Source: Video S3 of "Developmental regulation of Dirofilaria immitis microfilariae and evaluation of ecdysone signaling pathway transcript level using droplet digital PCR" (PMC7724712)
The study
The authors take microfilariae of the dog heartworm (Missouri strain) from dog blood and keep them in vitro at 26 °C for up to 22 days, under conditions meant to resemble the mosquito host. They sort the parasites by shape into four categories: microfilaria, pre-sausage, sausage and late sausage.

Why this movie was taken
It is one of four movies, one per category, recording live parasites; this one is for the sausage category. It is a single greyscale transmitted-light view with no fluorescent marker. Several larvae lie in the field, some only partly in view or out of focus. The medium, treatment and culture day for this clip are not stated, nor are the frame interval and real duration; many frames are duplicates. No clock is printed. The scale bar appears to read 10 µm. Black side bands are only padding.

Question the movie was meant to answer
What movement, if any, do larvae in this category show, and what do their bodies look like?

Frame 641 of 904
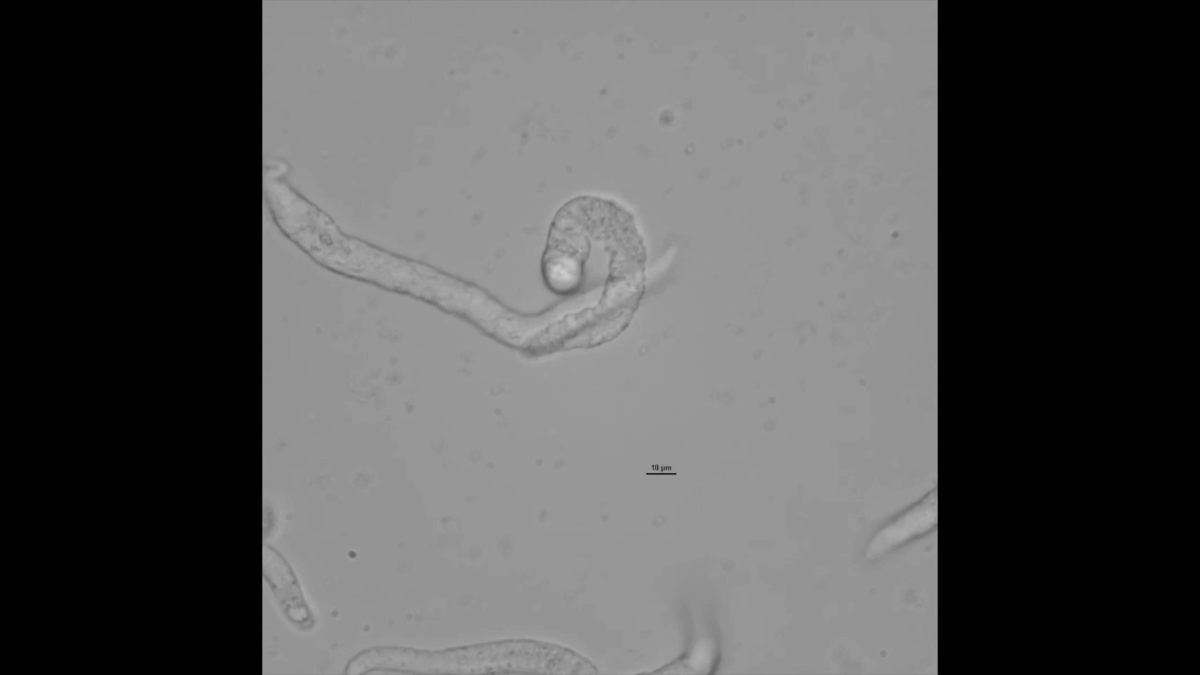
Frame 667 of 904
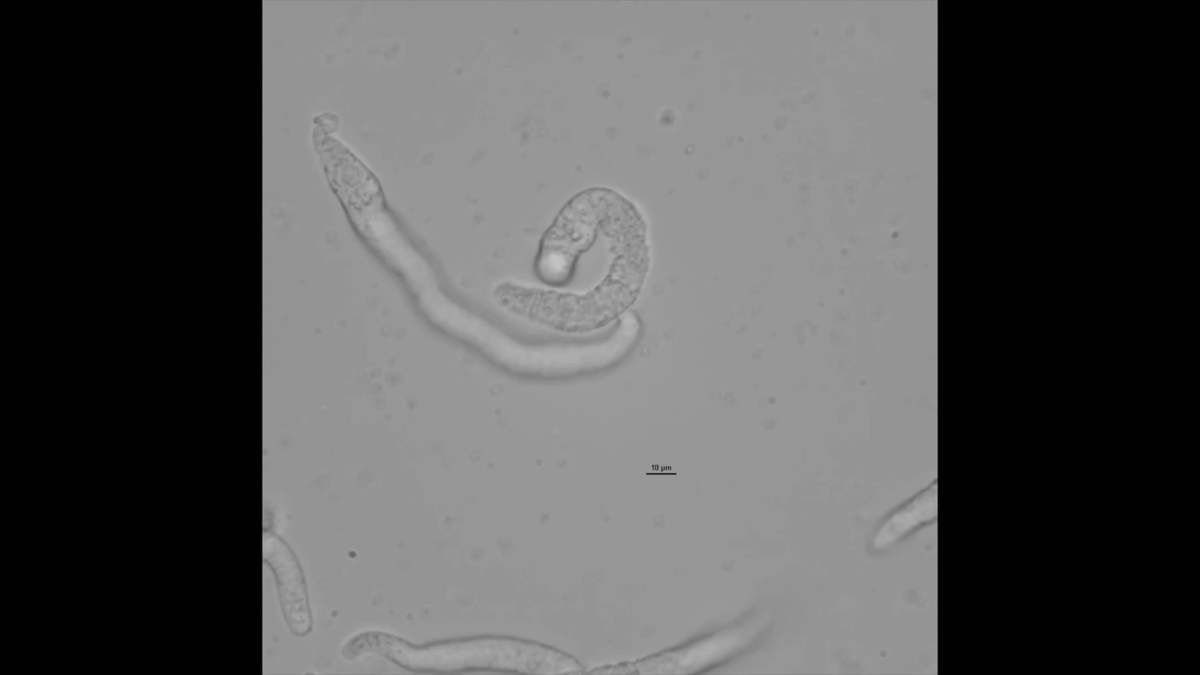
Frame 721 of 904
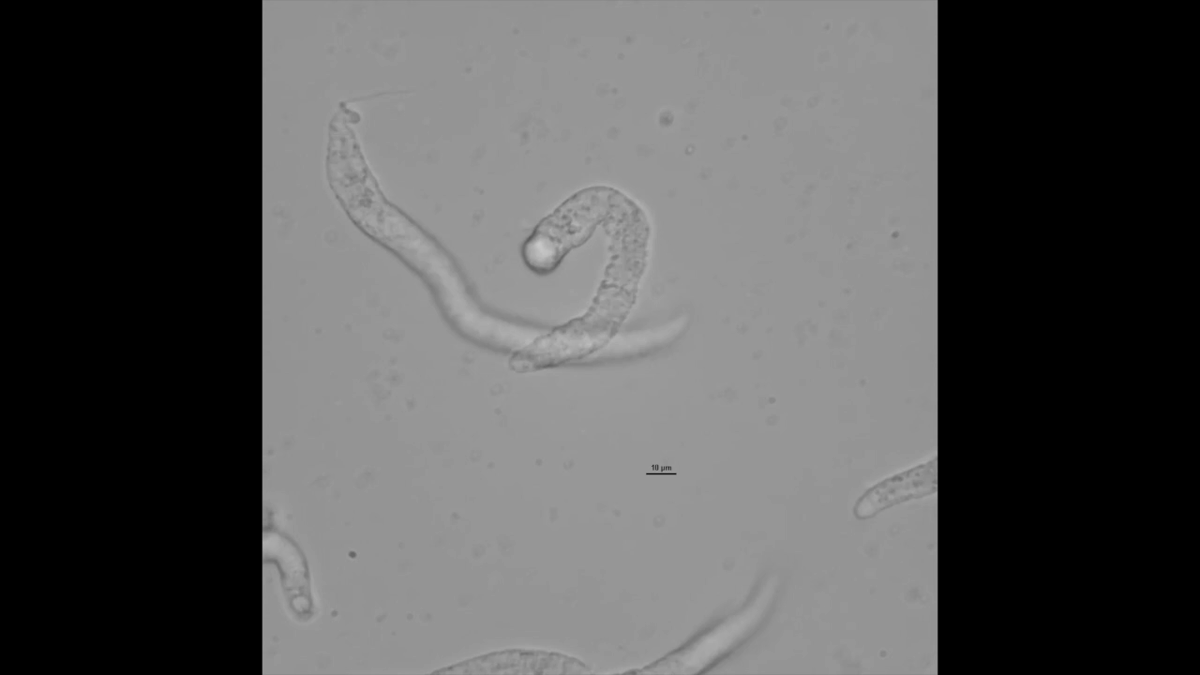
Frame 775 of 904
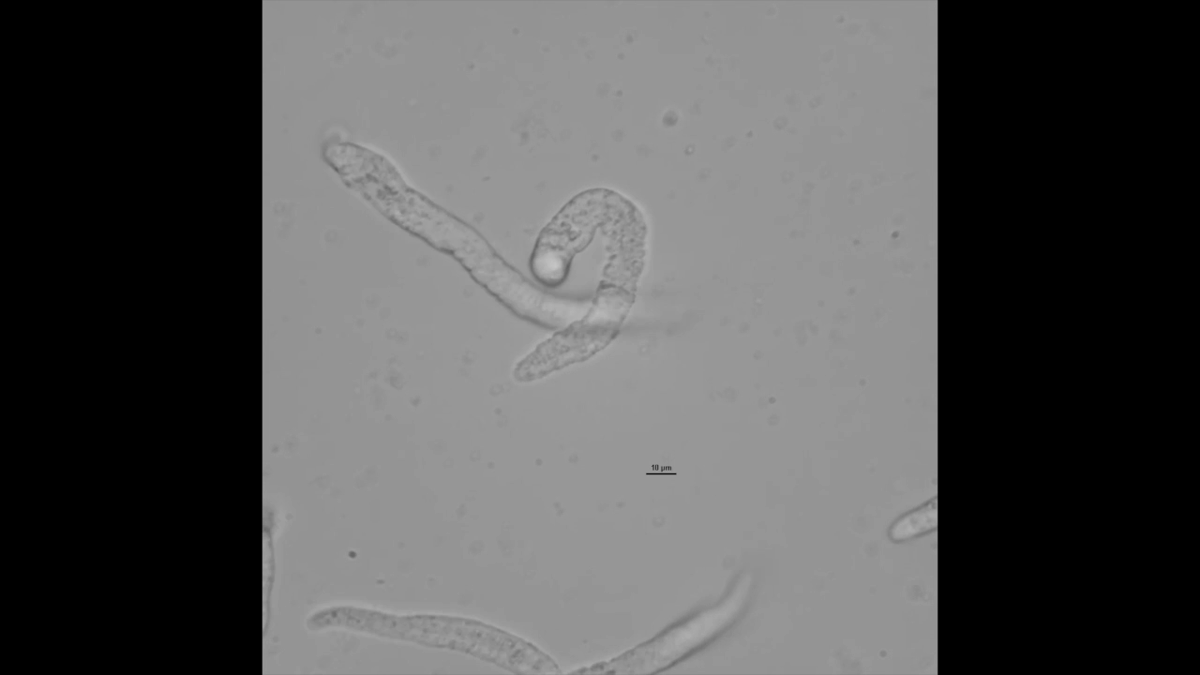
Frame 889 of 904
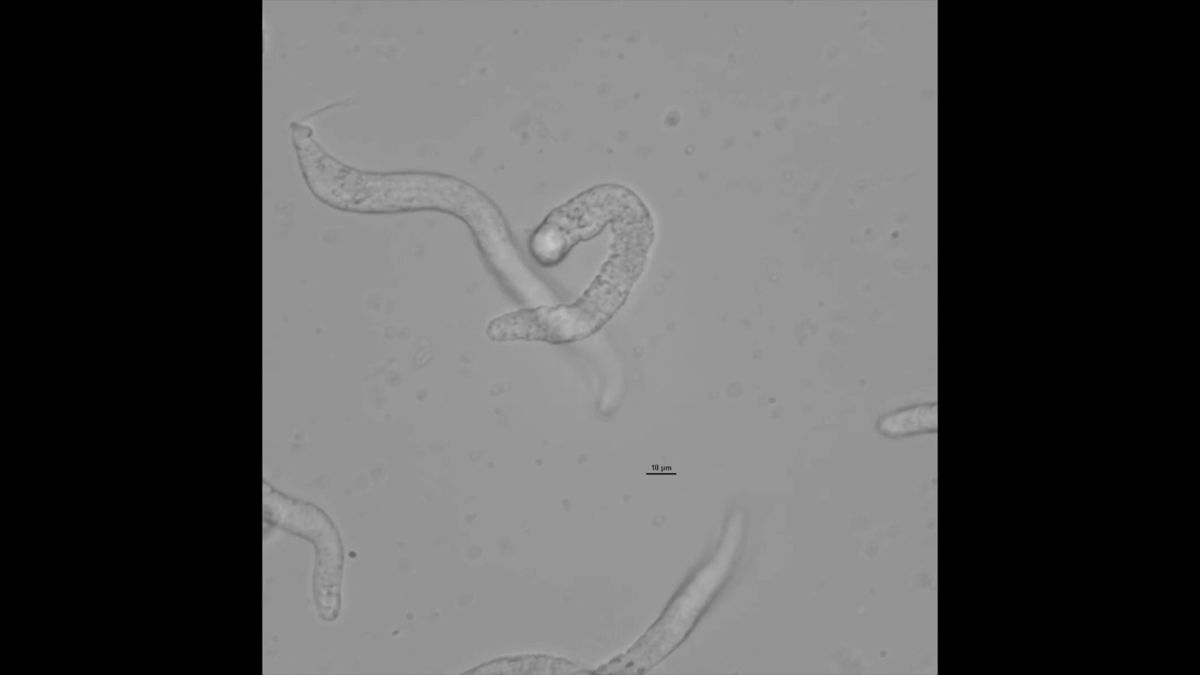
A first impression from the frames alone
The tail carries two distinct structures: a fine filament and a curled, bulb-like side projection. Seen: once the tail enters view, a short hooked or looped stub sits beside the tip (641-695). From 721 a filament about 25 µm long arises next to the stub, not from its end. By 901 the stub looks like a small bright vesicle while the filament base stays at the tail point. Established: filarial sausage larvae keep a tail spike, and an anal plug is described in filarial larvae. Inference: the filament is probably the tail spike and the stub a rectal or anal plug, or material being extruded. Loosened cuticle remains possible for either. The notes do not settle how the two relate.

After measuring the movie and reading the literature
Heartworm larva's tail is one bent whip
What looked like a thread plus a separate bulb on a young heartworm's tail is most likely one continuous tail: a short stalk bent into a hook that carries the thin tail thread, as the paper's own electron micrograph shows in the same stage.

Sausage-stage heartworm larvae are first-stage larvae whose bodies have shortened and swollen while the thin tail remains. The first reader saw a filament and a bulb on one tail and asked whether they were a tail spike and an anal plug.

What cannot be tested comes first. There is one identifiable tail, no z-stack and no cuticle label, so continuity can be judged only in projection.

Both features are real and move with the animal. At 3.1 pixels per micrometre the filament spans roughly 19-23 µm by eye and the hook 6-7 µm. The filament is present from 649, not 721.

They are probably one structure. In four of four frames with the fold in focus and valid endpoints (799, 805, 817, 823), a dark outline runs unbroken from the body flank round the hook to a dot from which the filament leaves, while the direct route crosses background-level brightness. In four more frames the dot joins the bulb. The wider automatic comparison was less tidy: 10 of 16 frames favoured the hook and 6 did not, two of the 10 were invalid, and the six had misplaced endpoints. In 679, 889 and 901 the filament base lies along the left body edge, and in 829 the dot looks detached; these views fit a separate spike as well. The 'vesicle' at 901 is not a late change, since ring views at 753 and 765 open into a hook again by 783.

The pre-sausage movie shows stalk and filament, kinked and then nearly straight; the late sausage shows a hook in all ten frames shown but no clear long filament. No hook was noticed in 20 sampled microfilaria frames, where the tail is often blurred.

The paper settles most of the question. In its scanning micrograph of a sausage larva, a curled stalk runs directly into an annulated filament (Fig 2c). Two pre-sausages have bent stalks with filaments, and two late sausages a coiled or curved tail end with a filament. The graphical abstract repeats these images. The text mentions only a 'fine tail at the tip'.

The filament as retained tail is supported. A plug, extruded material or loosened cuticle is not supported, though not excluded for this individual. Why the stalk bends is untested. This is ordinary anatomy already in the source's figures, hence the low score.

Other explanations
Rectal or anal plug, or extruded material, beside a separate tail spike (about 6%). For: rounded bulb beside the filament base in 881 and 901, and the filament in line with the left body edge in 679, 889 and 901. Against: the same bulb opens into a hook whose free end carries the filament (799-823); no growth or release seen over 641-901; the SEM hook is annulated stalk.
Loosened cuticle (about 4%). For: the authors mention some separation of the outer cuticle. Against: compact outline continuous with the flank. No cuticle label exists to test it.
Adherent debris (about 2%). Against: stays with the tail and keeps its form as the animal moves.
Focus effect: explains only the ring look at 753, 765 and 901.

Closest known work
PMC7724712 (source; passages read, Figs 1 and 2 viewed): same stage, same curled stalk plus filament by SEM. Left as new: only the live views of it rolling, already in its own movie.
PMC4382832 (opened, passages): D. immitis L1 in Aedes koreicus called sausage-like; no tail hook in the passages; its figure and movies not viewed.
PMC5319011 (opened, passages): sausage stage reached after 3-6 days in Aedes japonicus; no tail description found.
PMC3750234 (opened, passages): Brugia pahangi; passages concern adult worm and host tissue.
PMC12133980 (opened, passages): L3 molting; nothing on sausage tails found.

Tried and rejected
Stub turning into a vesicle over time: rejected, hook and ring views alternate. Filament fixed straight to the body: rejected in 799-823, unresolved elsewhere, apparent in 679 and 889. The 16-frame score is not used as a vote because endpoints were misplaced in many frames. First crops missed the tail and were redone. Threshold detection of the scale bar failed and was redone. Crops of other body ends: one lower-left end is blunt without a hook, probably a head; the right-hand crops fell largely on the padding, so other tails are untested. Searches found no published description of a hooked sausage tail beyond the source; older morphology is poorly covered.

